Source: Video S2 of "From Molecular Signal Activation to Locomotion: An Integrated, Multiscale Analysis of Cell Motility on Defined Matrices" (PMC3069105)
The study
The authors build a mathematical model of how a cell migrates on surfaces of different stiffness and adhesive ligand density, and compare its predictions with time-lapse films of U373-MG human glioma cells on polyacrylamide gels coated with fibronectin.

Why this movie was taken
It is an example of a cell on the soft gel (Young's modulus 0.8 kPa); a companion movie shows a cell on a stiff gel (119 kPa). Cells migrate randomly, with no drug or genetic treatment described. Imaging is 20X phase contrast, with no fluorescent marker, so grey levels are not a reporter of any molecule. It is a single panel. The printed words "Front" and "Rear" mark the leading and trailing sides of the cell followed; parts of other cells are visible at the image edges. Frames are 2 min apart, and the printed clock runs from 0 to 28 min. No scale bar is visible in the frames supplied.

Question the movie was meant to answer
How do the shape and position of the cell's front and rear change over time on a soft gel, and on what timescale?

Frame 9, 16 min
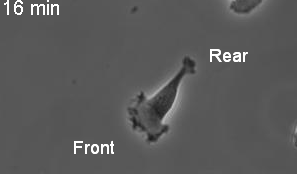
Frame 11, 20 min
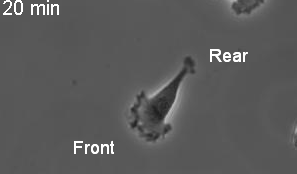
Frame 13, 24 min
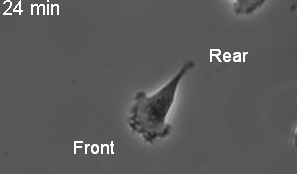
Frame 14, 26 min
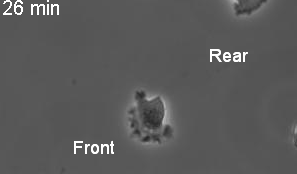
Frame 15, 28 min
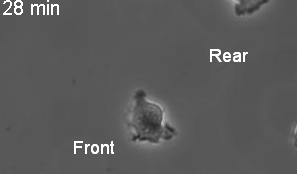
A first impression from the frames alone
The front's largest advance accompanies and follows tail release instead of preceding it. Frames: for 24 min the axial front limit gains only a few per cent of cell length while ruffles rearrange every 2 min. A small gain occurs across the release interval, and the largest single step comes in the next interval. Established: membrane tension restrains actin assembly in neutrophils, as cited in the notes. Inference: the anchored tail may hold the front back through tension or limited membrane supply, so the rear controls when the front can advance. Contraction could instead push cytoplasm into the front. With only two frames after release, chance is not excluded.

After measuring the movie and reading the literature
Front's biggest forward jump follows tail release
In one of the two cells filmed, the tip of the front made its biggest jump along the cell's axis as and just after the tail let go, but the front as a whole had advanced slightly more about ten minutes earlier with the tail still attached, so the film does not show that the tail held the front back.

The missing tests come first: nothing here cuts a tail, measures tension or shows actin, and each film holds one release. Cause is untested. What can be asked is whether the front advances less while the tail is anchored.

In the soft-gel cell the tail lets go between 24 and 26 min; the field is steady to about 1 px. Along the cell's axis the first reader is right. The front gains only about 4 px in 24 min, then 2.1 px across release and 5.2 px in the next interval, against 2.6 px for the best earlier step. Over two intervals this is 7.1-7.7 px, against at most 2.4-4.1 px earlier, in all four edge definitions. Which of the two steps is larger depends on the method, since frame 14's front is faint.

The claim shrinks when the whole front counts. Averaged over 45 degrees either side, the release pair gives 3.2-3.9 px; the pair at 12-16 min, with the tail attached, gives 3.4-4.4 px, larger in four of four definitions. Convex front area agrees at three thresholds. One filled texture outline disagrees, but includes a brightening halo. Also against me: mean advance per interval is about four times higher after release, though from two intervals.

The stiff-gel cell does not repeat the on-axis form: 4-5 px over its release pair, against 8-9 px before. Yet its front gains most on one flank after release, 17 against 4 px, and its mean over all directions is also largest then (7.4-7.9 against 5.7-6.0 px); the opposite flank did the reverse. Its rate hardly changes, about 3.0 to 3.4 px per interval. So the on-axis claim holds in one of two cells, and a weak general link stays open.

The best account is protrusion in bursts whose site shifts, perhaps with recoil of tail material into a rounding cell. That is inference. Restraint by an anchored tail is not excluded, only unsupported: one time in seven the largest of 14 steps would fall in the last two by chance.

The source never plots front position. Its model adds a rear pull that lasts until rupture, and its soft-gel centroid curve steepens at each release, so a slowing rear is already in the paper's thinking. Tension limits actin assembly in neutrophils; a review of one-dimensional migration finds little rear influence on front motion. Retraction-induced spreading is an old idea I recall but could not reach.

Many releases or timed cuts, filmed faster, would decide it.

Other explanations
1. Recoil or contractile push of tail material into the front, about 20%. For: the rear goes within 2 min; total outline falls 2837 to 2191 px2 while its front part rises (halo-sensitive); the dark body lies farther forward. Against: gain is local, and by dark edge larger in the later interval.
2. Anchored tail restrains the front through membrane tension or supply (the first reader's idea), about 12%. For: axis timing and the higher mean rate after release; neutrophil tension feedback. Against: equal or larger soft-gel whole-front advance with the tail anchored, and steady advance of the anchored stiff cell (about 3 px per interval); PMC7380942 cites work that tension does not propagate far. Tension unmeasured.
3. Optical effect of rounding alone, about 8%. For: front halo brightens. Against: the dark ruffle itself shifts about 5 px on the axis (kymograph).

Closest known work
Nearest opened: PMC3069105 (source): its model speeds the centroid after each rear release. Left over here: a front-edge measurement around one release, on one axis of one cell.
PMC4900667 (opened by passages): neutrophils; tension limits actin assembly, and lower tension activates it (citing earlier work). Different cell, no natural tail release.
PMC11062138 (opened by passages): 1D review; rearward protrusions affect front motion very little, and inefficient tail retraction reduces protrusion little. Against strong rear control.
PMC7380942 (opened by passages): front-rear Rho/Rac coordination; tail retraction as last step; cites evidence against long-range tension.
PMC3523968 (opened by passages): walking model, front fixed while the tail moves; opposite order.
PMC10881163, PMC9395190 (opened by passages): abrupt tail retraction; front/back cycles; no post-release front measurement in the passages read.
Memory only, untested: retraction-induced spreading in fibroblasts (Chen; Dunn and Zicha), the same idea; not found in checks.

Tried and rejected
Largest-component masks lost ruffles in frames 9, 12 and 14 and gave a false -11 px step. Single th-12 excursions near frame 9 in a check are segmentation dropouts. Filled-closing outline of Video S1 leaked. First Video S1 measurement was clipped at the top; redone in checks. Cell-body threshold tracking jumps between frames; no speed quoted. Video S1 convex front area disagrees between methods and is not used. Drift and repeated frames excluded.

